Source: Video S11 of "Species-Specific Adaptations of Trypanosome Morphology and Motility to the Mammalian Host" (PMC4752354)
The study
The authors use high-speed microscopy to compare the swimming, flagellar beating and cell shape of four livestock-infective African trypanosome species (T. vivax, T. brucei, T. evansi, T. congolense) taken from infected animals.

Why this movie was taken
It is one of a set of recordings, made for different species and strains, used for single flagellar beat analysis. It follows a Trypanosoma brucei ILTat 1.4 cell in a fresh, undiluted wet film of mouse blood, among red blood cells. There is one panel, in greyscale, with no fluorescent marker reported. The white lines were added by the authors: each marks the position of the posterior end of the cell body at the start of a successive flagellar beat. They are not structures in the sample, and many are already drawn in the first frame. The movie was recorded at 500 frames per second (2 ms per original frame); no clock is printed, and the playback speed and total real duration are not stated in the caption. Scale bar 10 µm.

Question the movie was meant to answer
How does this trypanosome move through blood from one flagellar beat to the next, and what are its swimming speed and beat frequency over time?

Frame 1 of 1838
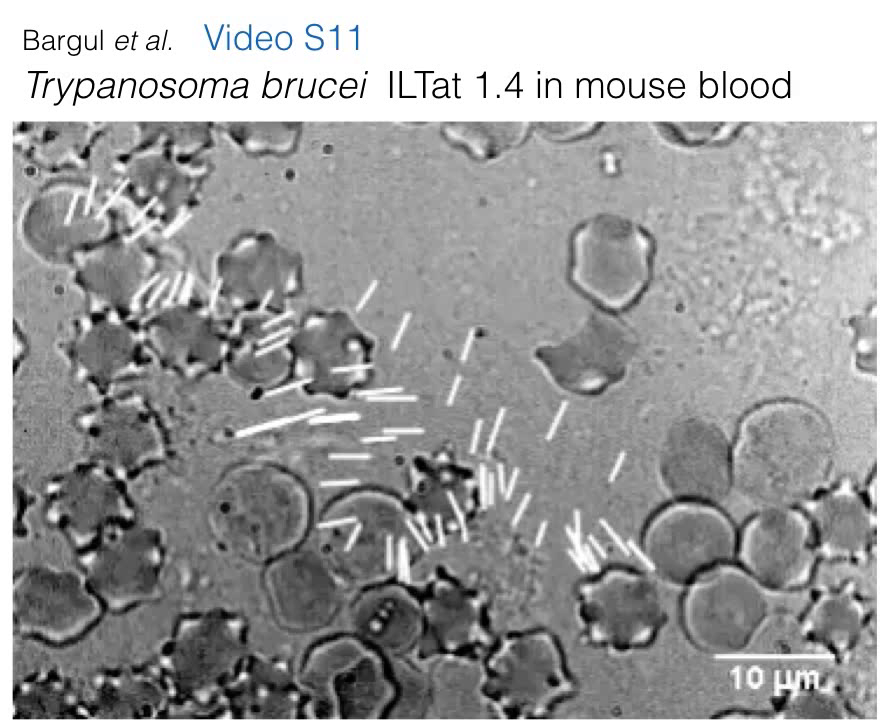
The system is a single bloodstream *Trypanosoma brucei* swimming through plasma crowded with mouse red cells. Its flagellum leaves a pocket near the posterior end and runs forward along the body, attached to it, to a short free anterior tip. From other work, axonemal dyneins drive bending waves mainly from tip to base. These waves deform the elastic, microtubule-braced body and pull the cell along tip first while it rotates, and reversed waves from the base can make it back up or reorient (PMC3499580). At this scale viscosity dominates, so the cell stops almost as soon as beating stops, and each beat's displacement depends on waveform and surroundings. Following the posterior end beat by beat tests how well beats become travel.

The parasite is only faintly visible: a pale, slender body lies in the passage between crenated red cells, heading toward a narrow gap, so the marks around it probably belong to the start of the run. Red cells, many crenated and others smooth, pack the margins around a more open pool of plasma. Crenation is probably a wet-film effect, not damage by the parasite. The pre-drawn marks, which summarise the whole recording, crowd together beside red cells in places and spread out across the open plasma. That suggests progress per beat will vary widely, with short steps probably reflecting hindrance or changes of direction.

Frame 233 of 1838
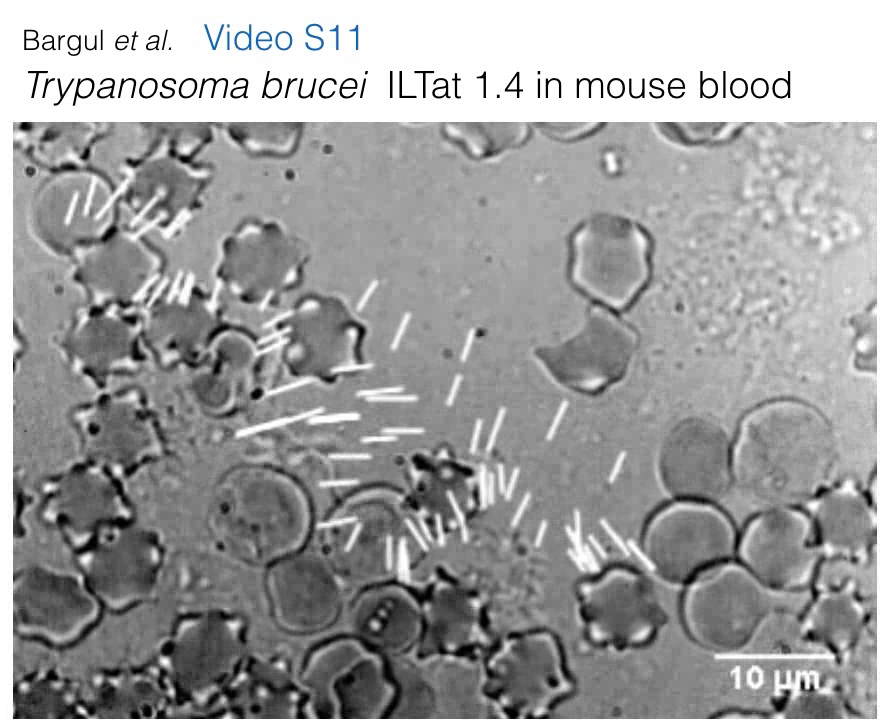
The trypanosome is threading a narrow gap between red cells and emerging into open plasma, probably tip first. The pale body slides down between the crenated cells and bends into the gap beside a small smooth red cell. A fine anterior process then comes out on the plasma side and lengthens into a wavy front that reaches the large round red cell, while the rear still lies in the gap.

The passage moves the obstacles. The smooth red cell buckles into a folded cup, turns and is pushed aside, and the crenated cells on either side of the gap rotate and shift by about a micrometre. Probably the flagellar waves press the body sideways against these cells, and the soft spectrin-supported membrane yields more than the crenated cells do. The closely spaced marks along this route fit short steps per beat in confinement, though red cells may also offer surfaces to push against: in pillar arrays, obstacles the size of red cells speed *T. brucei* up (PMC3499580).

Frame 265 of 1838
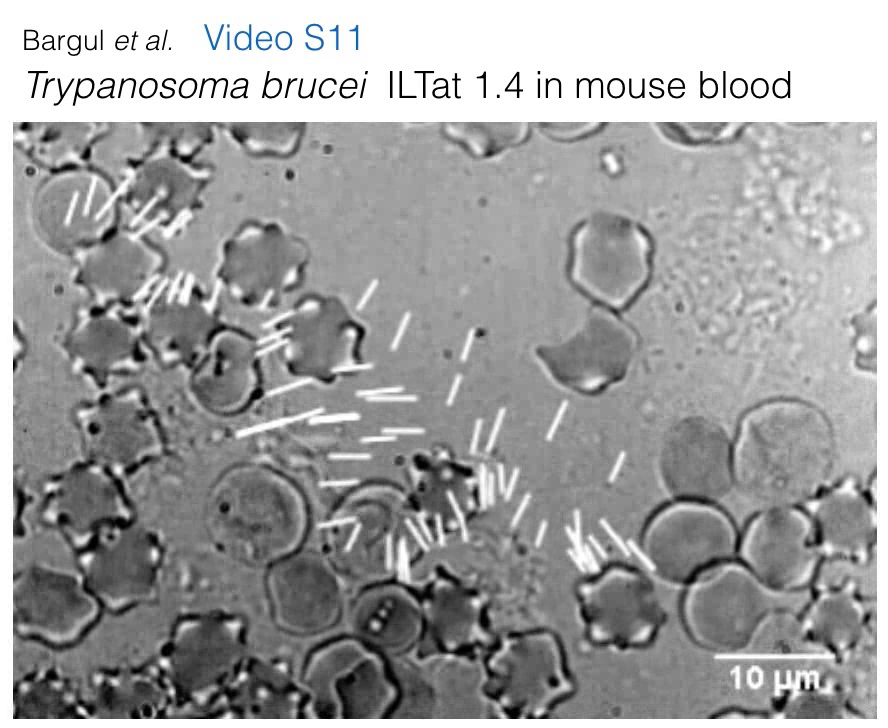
The trypanosome is probably drawing its rear out of the gap while its front works along the round red cell toward the next smooth one. The fine, wavy body over the round cell's edge changes its bends from moment to moment but advances little, as expected if successive flagellar waves reshape the cell more than they move it. Curved contours inside the neighbouring smooth red cell come and go throughout, now an arc, now a tight hook, and the front is also seen briefly in the plasma just above that cell. Most simply, the flexible anterior end is sweeping over or under the cell with each beat, although waves denting the membrane could add to the contours.

Behind it, the folded red cell reopens from a cup into an oval that keeps a dark central crease. Its spectrin skeleton stores elastic energy when bent, so it probably springs back as the parasite's pressure eases. This recovery shows that the passage deformed the cell without visibly rupturing it. The crenated cell opposite barely moves, perhaps because it is stiffer or better anchored.

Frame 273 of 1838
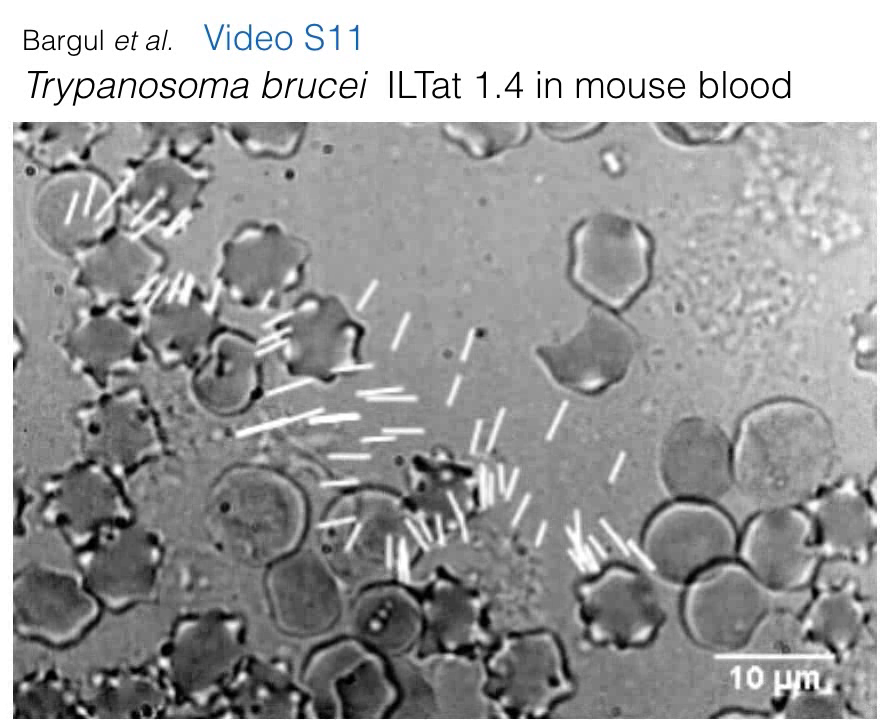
The trypanosome keeps reshaping itself without clear forward progress. Its fine body still lies over the upper edge of the round red cell, but the part nearest the next smooth red cell now forms a clearer, smoother arc, consistent with a bending wave moving along the attached flagellum. The direction of that wave cannot be read from so short a stretch.

Inside the smooth red cell, the strong curved contour seen at the start has largely faded, leaving a more even interior. So it was not a lasting fold: either the parasite's anterior end swept across or beneath the cell and then shifted position or focus, or a dent pressed by the flagellum relaxed. Its quick loss contrasts with the first red cell, whose dark crease persists. Probably that cell was bent more severely, or is still held by its neighbours. The surrounding red cells barely move, so whatever force the parasite exerts here stays local.

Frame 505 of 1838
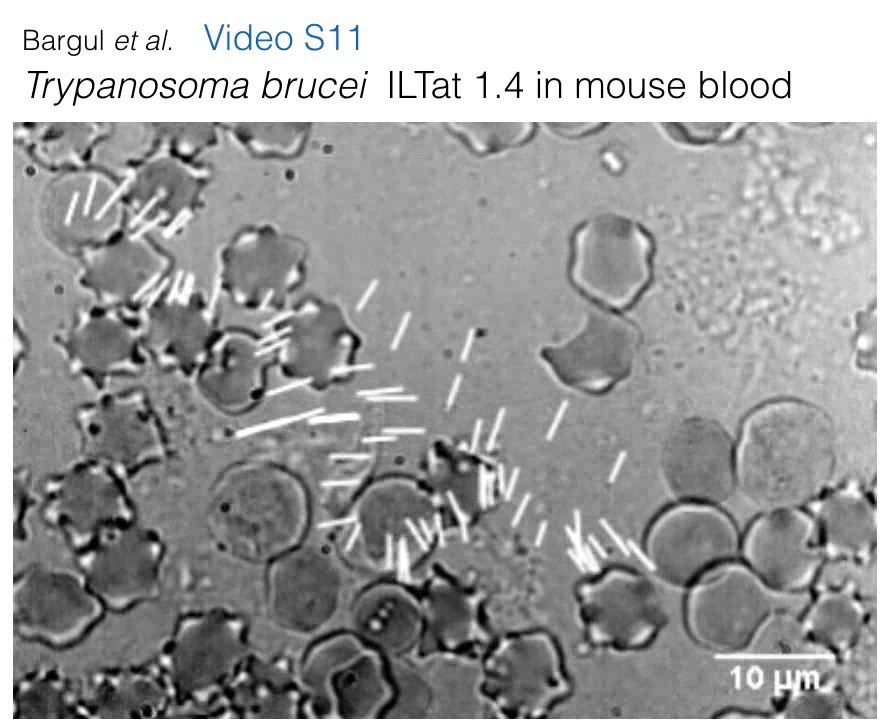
The trypanosome is turning into the gap between the round red cell and the smooth one beside it, and is now probably working its front around the smooth cell. Its fine body first lies over the round cell's shoulder, then bends down into the gap. By the end, the visible trailing part has swung across into the open plasma above, leading down toward the gap. The stalled bending noted earlier thus led to a change of course, probably as successive waves redirected the flexible front between obstacles.

The small oval red cell below is flattened on its gap side, then deeply folded, and rounds up again once the fold fades. That is the signature of a brief push, probably from the probing anterior end, followed by elastic recoil of the spectrin skeleton. The first red cell still keeps its crease. The smooth red cell and its crenated neighbour end up displaced away from the gap, so the effect now reaches beyond a local dent.

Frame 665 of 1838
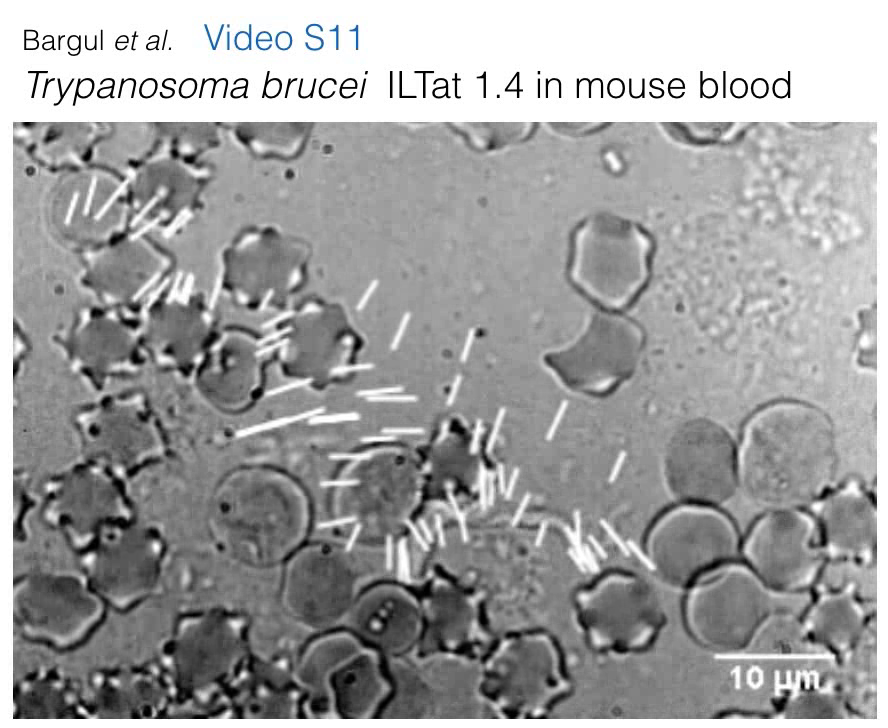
The trypanosome has worked around or beneath the smooth red cell and is now emerging into open plasma on its far side, probably tip first. Its contours first lie along that cell's gap side and lower edge. A fine process then appears below the crenated neighbour and lengthens into a wavy, then broadly arched body reaching toward the next crenated cell. About 15 µm is now exposed, so the rear probably still lies by the smooth red cell, where the authors' marks crowd together. Short posterior steps there fit a rear drawn slowly through contact while the front is already free to extend.

The smooth red cell is lifted about 2 µm toward the open plasma as the parasite passes along its lower side, and its outline changes from a tilted, overlapping shape to a rounder one. The crenated neighbour rotates and shifts with it. Probably the undulating body pushes against both as it passes, gaining some thrust from them, though viscous drag could also move them. Both remain intact.

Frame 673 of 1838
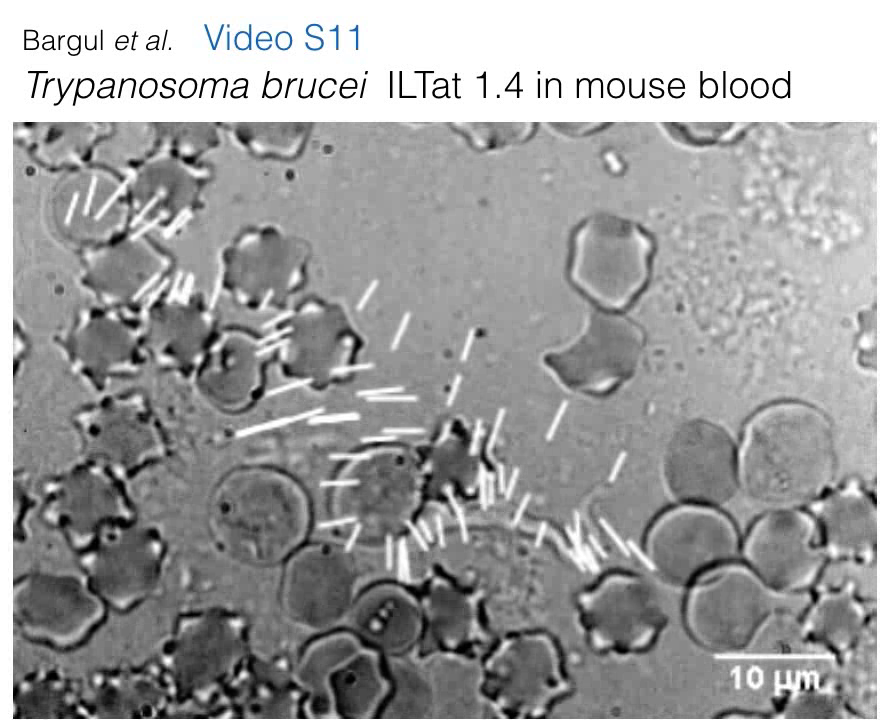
The trypanosome is bending its front sharply rather than advancing much. Its arched body still runs from the lower edge of the smooth red cell toward the next crenated cell, but the far part now slopes down more steeply. Beyond it, a much finer filament has appeared, hooking up into the open plasma. This is probably the slender anterior end with its free flagellar tip, which supports the earlier reading that the cell emerges tip first. It could have swung there on a new bend or rotated into focus.

In *T. brucei*, forward-swimming waves usually start at the tip, where the body is thinnest and bends most easily, so strong curvature there fits a beat starting or steering the front. Two shapes cannot give the wave's direction. The hook points toward a more widely spaced set of marks, so the cell may be about to turn that way. The neighbouring red cells hardly move, as expected while the front bends in free plasma.

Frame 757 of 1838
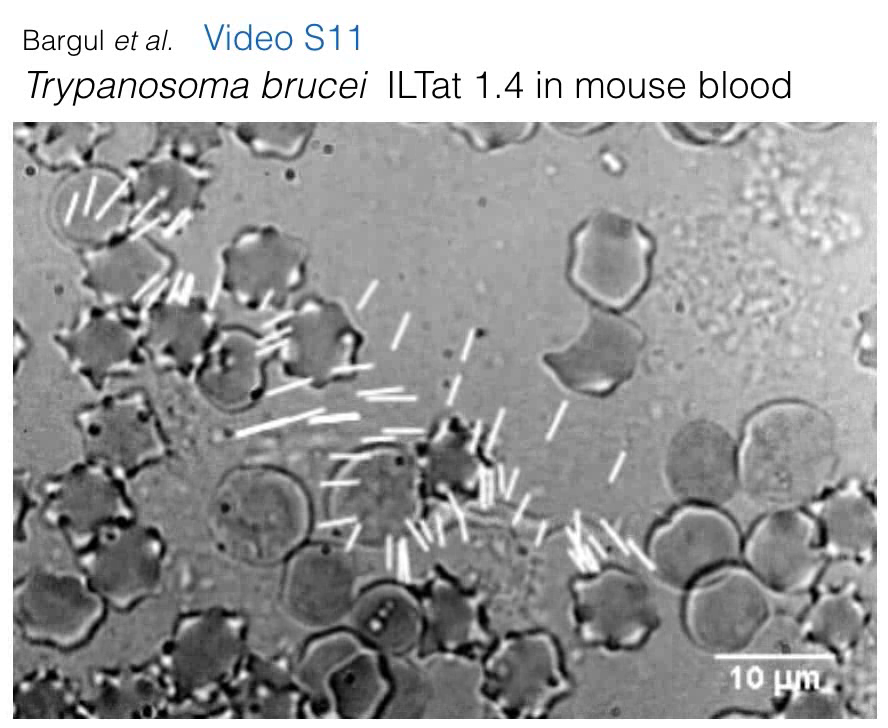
The trypanosome is sweeping its thin front from side to side while the thicker body stays nearly in place below the crenated cell, so beating here reorients and probes more than it advances. The hooked anterior filament first leaves the open plasma, then curls down against the left side of the lower crenated cell, and later arches back up and reaches the smooth red cell beyond. The hook was therefore a passing bend and not yet a change of course.

The slender front probably bends this far because it has little cell body around the flagellum to stiffen it, while the rear is thicker and still beside red cells. Contact shows in the obstacles: the crenated cell shifts and its outline changes, and the smooth cell ends with a notch where the front arrives, probably a dent in its soft membrane. A crest that forms where the body starts to thin can be followed backward along the cell, about 4 µm toward the rear in the time of roughly one beat. The flagellum is thus beating from tip to base, the forward-swimming mode, even though the rear hardly moves.

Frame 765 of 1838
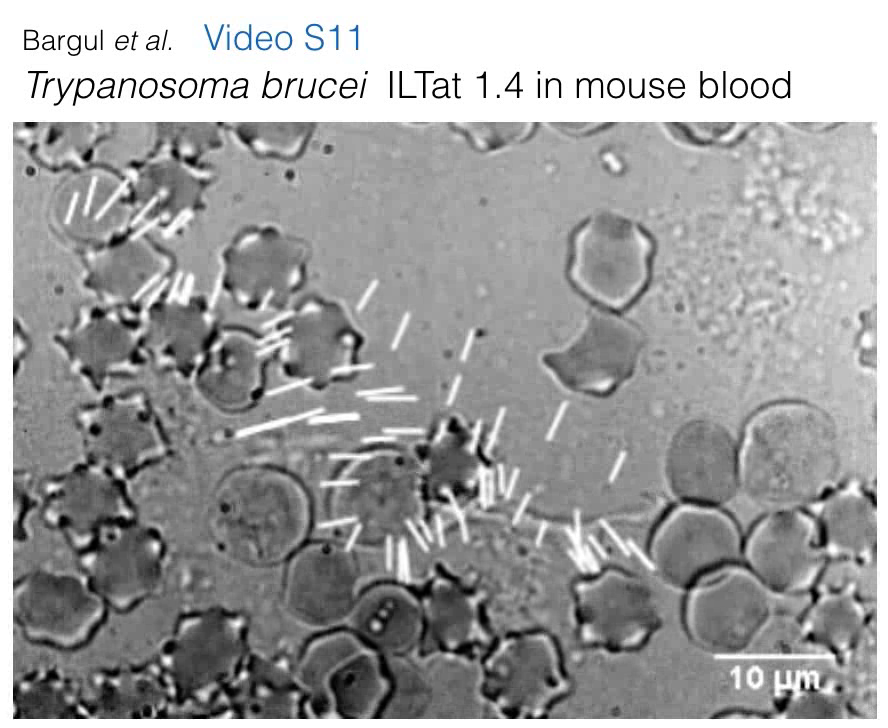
The trypanosome is unbending its front half into one long, shallow curve, which carries the tip up along the nearest smooth red cell. The kinked mid-body below the crenated cell flattens first. The thin anterior part then rises toward that red cell's upper shoulder, near its junction with the small oval cell above. About 14 µm of the parasite now spans the plasma, and its visible rear still begins beside the crenated cell, so most of this reach probably comes from a change of shape rather than travel.

This probably belongs to the continuing tip-to-base beat, with the old bend passing rearward and the microtubule-braced body recoiling elastically behind it, although rotation out of the focal plane would look similar over so short a stretch. As the tip slides up, the notch it had pressed into the smooth red cell rounds out almost at once. The contact was therefore light, and the spectrin skeleton recovered within milliseconds. The extended front points along the next marks, toward this cluster, but the rear has yet to follow.

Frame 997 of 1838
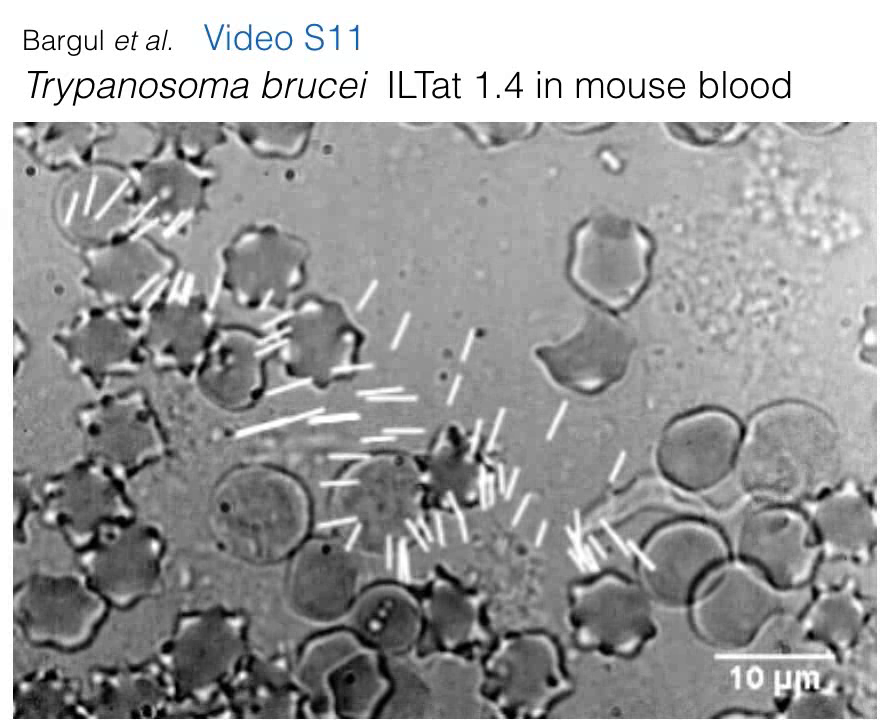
The trypanosome has now followed through: its rear leaves the crenated cell and crosses the open plasma, so the reach seen earlier becomes real travel of roughly 10 µm. The body first stays stretched between the two obstacles, then gathers into tight bends beside the smooth red cells. After that it mostly reshapes in place, which fits the authors' marks being spaced across the plasma and crowded here.

The front is wedging into the junction between the oval red cell and the smooth one below. A fold crosses the oval cell, its side dents, and the lower cell briefly notches. By the end the two cells, formerly touching, stand about 2 µm apart with the parasite's wavy contours running through the gap. Flagellar bending probably pries them apart, since their contact is weak and their membranes yield. Both round up again largely intact, as expected of elastic spectrin skeletons. The thicker rear still lies outside, so passage is not complete.

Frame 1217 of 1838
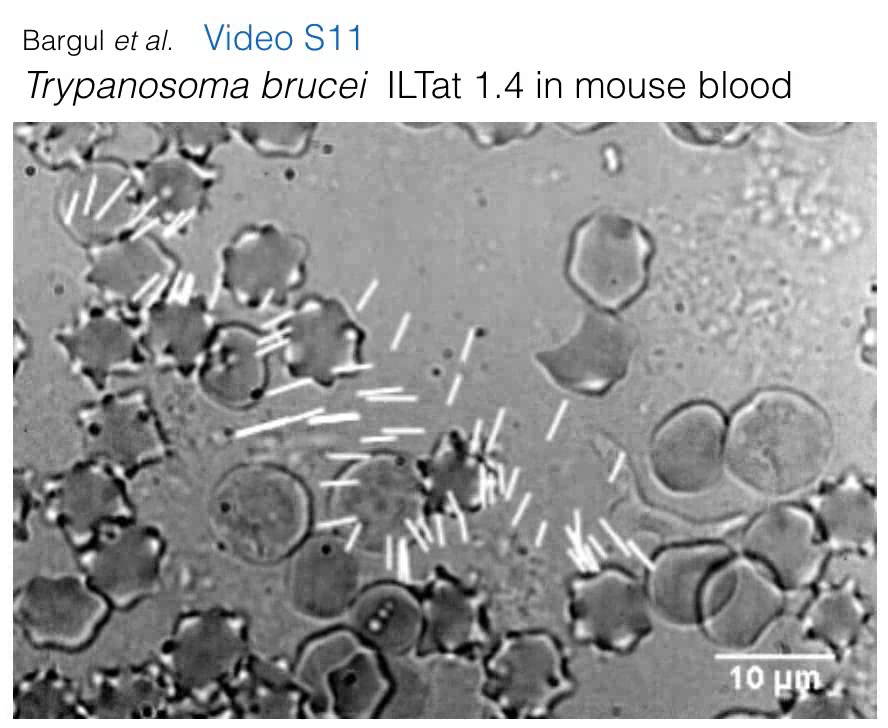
The trypanosome abandons the gap and starts to back out of it, posterior end first. Its front first reaches under the large pale red cell, where it makes a loop, while the rear stays outside near the crowded marks. The body then gathers into a tight S below the two upper cells. From there the rear swings away from the crowded marks into open plasma, at first as a blurred, out-of-focus outline and finally as a faint process beside the first of the widely spaced marks, while the slender front still lies among the red cells. No marks lie deeper in the gap, so the rear never followed the front in.

In other work, *T. brucei* caught in tight spaces reverses its flagellar beat and swims backward, which frees it (PMC3499580). The same response probably begins here, although the wave direction cannot be followed through the S. The folding body widens the gap to about 4 µm. The lower smooth cell flattens into an oval and has not yet rounded up, while the pale cell's curved contours come and go, from either a dent or an overlying parasite.

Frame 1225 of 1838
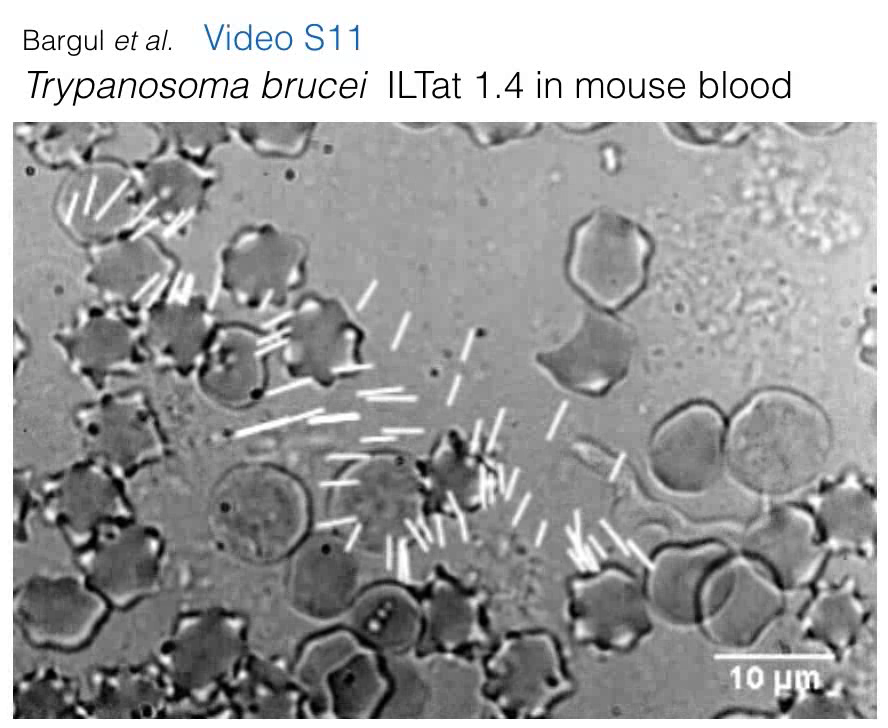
The trypanosome's posterior end comes into focus in the open plasma, which confirms that the cell is leaving the gap rear first. A faint process before, it now shows as a broad, tapering outline about 4 µm long, as expected when a rotating cell turns its thick rear into the focal plane. This end holds nearly the same place, so little travel occurs in so short a time, and the mid-body still crosses the plasma below the two upper red cells with nearly the same bends.

At the opposite end, the parasite's contour turns up toward the underside of the pale red cell, where a short fine line appears. This is probably the slender anterior end, still caught among the red cells. The crease in the pale red cell has faded, probably through elastic recoil or because the front moved off it. The gap stays open, since the body still occupies it.

